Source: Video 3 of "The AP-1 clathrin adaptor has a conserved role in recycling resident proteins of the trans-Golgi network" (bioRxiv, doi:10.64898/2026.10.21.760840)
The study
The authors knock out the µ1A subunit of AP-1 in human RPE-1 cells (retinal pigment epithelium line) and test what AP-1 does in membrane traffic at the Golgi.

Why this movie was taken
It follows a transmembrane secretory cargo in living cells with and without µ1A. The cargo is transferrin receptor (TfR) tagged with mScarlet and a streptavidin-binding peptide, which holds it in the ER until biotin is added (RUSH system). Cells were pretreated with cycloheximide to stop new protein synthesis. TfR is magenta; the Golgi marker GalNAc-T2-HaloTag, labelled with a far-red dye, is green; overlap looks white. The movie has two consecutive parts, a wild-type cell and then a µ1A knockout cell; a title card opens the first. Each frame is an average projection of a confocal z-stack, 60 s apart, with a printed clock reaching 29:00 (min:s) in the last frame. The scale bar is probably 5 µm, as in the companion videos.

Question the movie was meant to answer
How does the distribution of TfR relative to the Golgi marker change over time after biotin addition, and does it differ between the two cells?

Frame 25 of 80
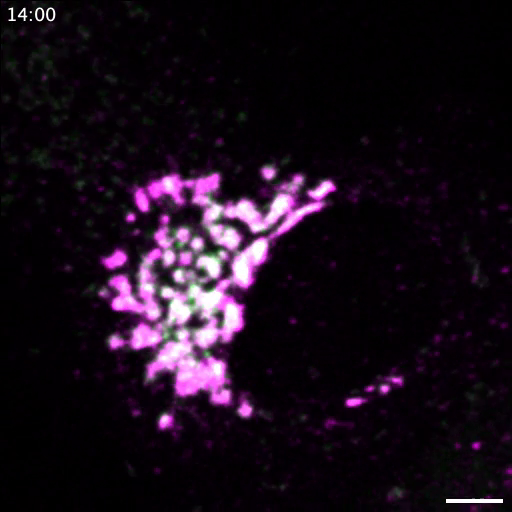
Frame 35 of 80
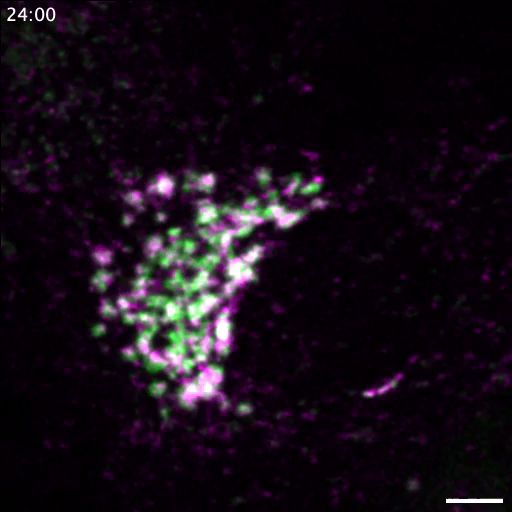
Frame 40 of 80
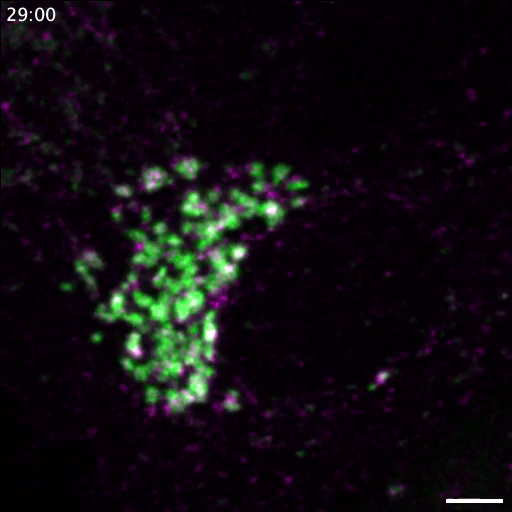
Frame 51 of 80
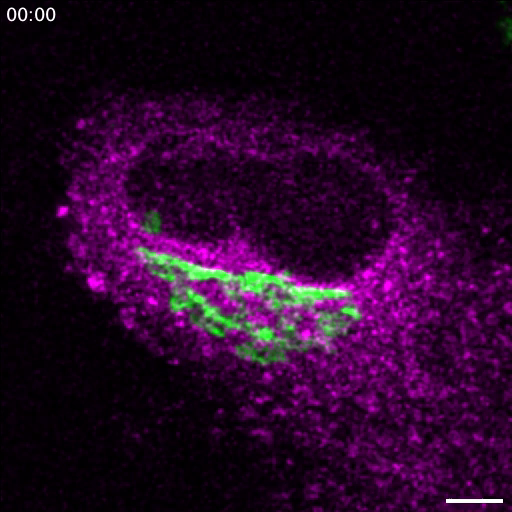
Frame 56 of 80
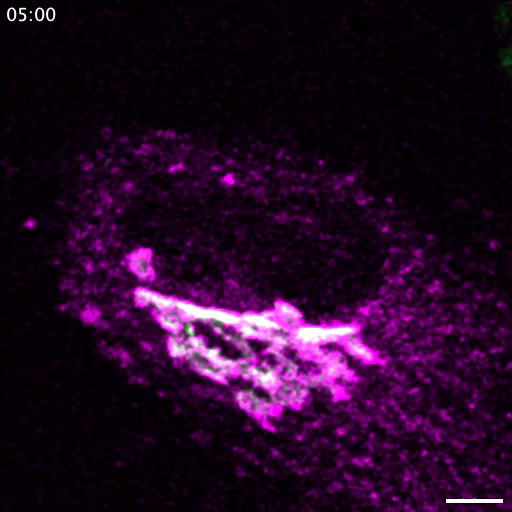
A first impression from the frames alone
Cargo-enzyme separation in the knockout begins when wild-type export begins. Seen: the wild-type ribbon holds TfR and then forms threads at 16-17 min. In the knockout ribbon, GalNAc-T2-rich fringes and nearly pure TfR areas first emerge at about 15-17 min, but TfR stays. Inference: the time cargo needs to pass beyond the enzyme-bearing cisternae may be intact without µ1A, with only departure failing. The holding phase would then be a transit time that AP-1 does not set. Stack tilt, clipping or coincidence between two cells could give the same match.

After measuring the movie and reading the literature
Cargo–enzyme timing match is seen once only
In one cell lacking AP-1, cargo begins to part slightly from a Golgi enzyme at about the time a single normal cell starts exporting, but other knockout cells do not show that timing, and the paper already plots that knockout cargo starts leaving only slightly later and leaves more slowly.

The tests that would decide this idea, arrival of cargo at a trans-Golgi marker, onset times in many unsaturated cells and µ1A rescue, cannot be run on these files. The one that could, repetition, failed: the time match is in 1 knockout and 1 wild-type cell and in 0 of 3 other movies.

What is seen. Wild-type Golgi TfR is flat until about 17 min and falls from 18-19 min; threads are visible at 16-18 min. In the knockout cell, a rank correlation between TfR and GalNAc-T2 drops from 0.84 at 15 min to 0.74 at 20 min with near-constant clipping, and enzyme-rich pixels lying away from bright cargo rise from 82 to 592 between 15 and 24 min. Realigning the channels frame by frame keeps that rise, so a modest separation is probably real.

What speaks against the description. Cargo-rich, enzyme-poor lobes are present by 6-10 min. Green fringes appear only from 23 min and depend on gain. Equal-area overlap shows no step; the correlation partly recovers at 26 min and its break cannot be dated. Displayed knockout TfR falls by about a quarter from 13 to 29 min. The wild-type cell separates in the same way from 15-20 min, so separation is not particular to the knockout. Tilt and internal clipping remain possible.

Other movies. Both knockout iFRAP cells, filmed from about 26 min, start highly overlapped and separate later; ESCargo in Video 1 still gains overlap at 30 min. A different trend appears: remaining cargo moves towards enzyme-poor areas in 2 of 2 knockout and 0 of 2 wild-type iFRAP cells, but the Video 3 knockout shows the opposite. A holding compartment after the enzyme is therefore inferred, not shown.

The paper plots the population result: mean TfR peaks near 15 min in 15 wild-type and near 17 min in 18 knockout cells, then declines more slowly, with export 1.5-2-fold slower. Nearest published work reports delayed TGN exit of TfR without AP-1 (PMC11567898) and continued maturation with impaired detachment (PMC13408501).

I conclude that the separation is weakly real in one cell, that its coincidence with wild-type export is probably chance, and that the biological core, slower departure, is known. An AP-1-independent transit clock is neither shown nor excluded.

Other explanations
Motion/channel offset: tested per frame. Realignment leaves the rise (84 to 526 px), so a minor cause of the separation (about 10%); it may still colour trailing edges.
Falling TfR and display gain: explains the visible green fringes (KO frame 80: 408 px at gain 1, 1 at gain 2; WT frame 40: 14,540 at gain 1, 533 at gain 3), about 80% for what the eye sees. It does not readily explain the rank-correlation fall at constant clipping, although heavy simulated clipping lowers KO correlation (0.74 to 0.60), so internal clipping is not fully excluded.
Ribbon tilt or contraction: KO ROI 20,900 to 17,600 px; not excluded in an average projection (about 30% as a major part).
AP-1-independent transit clock (first reader): not excluded, about 15%. The later mean KO peak and slower KO accumulation, and the high KO overlap at about 26 min in Videos 2 and 4, speak against it.
Slower intra-Golgi transit in KO: fits those same facts; untested (about 25%; rivals overlap and need not sum to 1).

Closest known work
Nearest: PMC11567898 (Stockhammer 2024; passages opened). Same cargo type (TfR-RUSH) and AP1µA KO, in HeLa; TGN exit delayed, cargo retained in long perinuclear ARF1/Rab11 tubules; Pearson with ManII over time. Differs: no onset of separation compared between genotypes in the passages read.
PMC13408501 (Takiguchi 2026; passages opened): without AP-1 recycling endosomes still mature but detachment from the Golgi is impaired and delivery delayed. Same idea (progression on, departure impaired); differs in cargo (GPI-AP) and BFA washout.
PMC12508209 (Pirozzi 2025; passages opened): slow phase before exit read as intra-Golgi transit, about 5 min in RPE, 15 in HeLa; no AP-1 loss.
PMC10996651 (Robinson 2024; passages opened): AP-1 vesicles begin to take up cargo 30 min after ER exit; not a knockout transit test.
Left as new: only the strict claim of an unchanged pre-export clock, which these movies do not establish, and a small enzyme-poor shift in 2 KO iFRAP cells.

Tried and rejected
Pixel Pearson and colour-ratio counts: gain dependent. Equal-area Dice: no step in KO. Piecewise breaks: usable for WT TfR loss, too uncertain for KO separation. Thread counter: missed visible threads, so its low counts mean nothing. Centroid offset: grows from the start and peaks at 14-15 min, no onset at 15-17. Motion as the main cause of the separation: I rated this higher at first; per-frame realignment did not remove it. Video 2 KO ratios after about 16 min: rejected, signal near zero. Rising peripheral TfR as the whole cause of the Video 4 enzyme-poor shift: rejected, it survives ring subtraction.

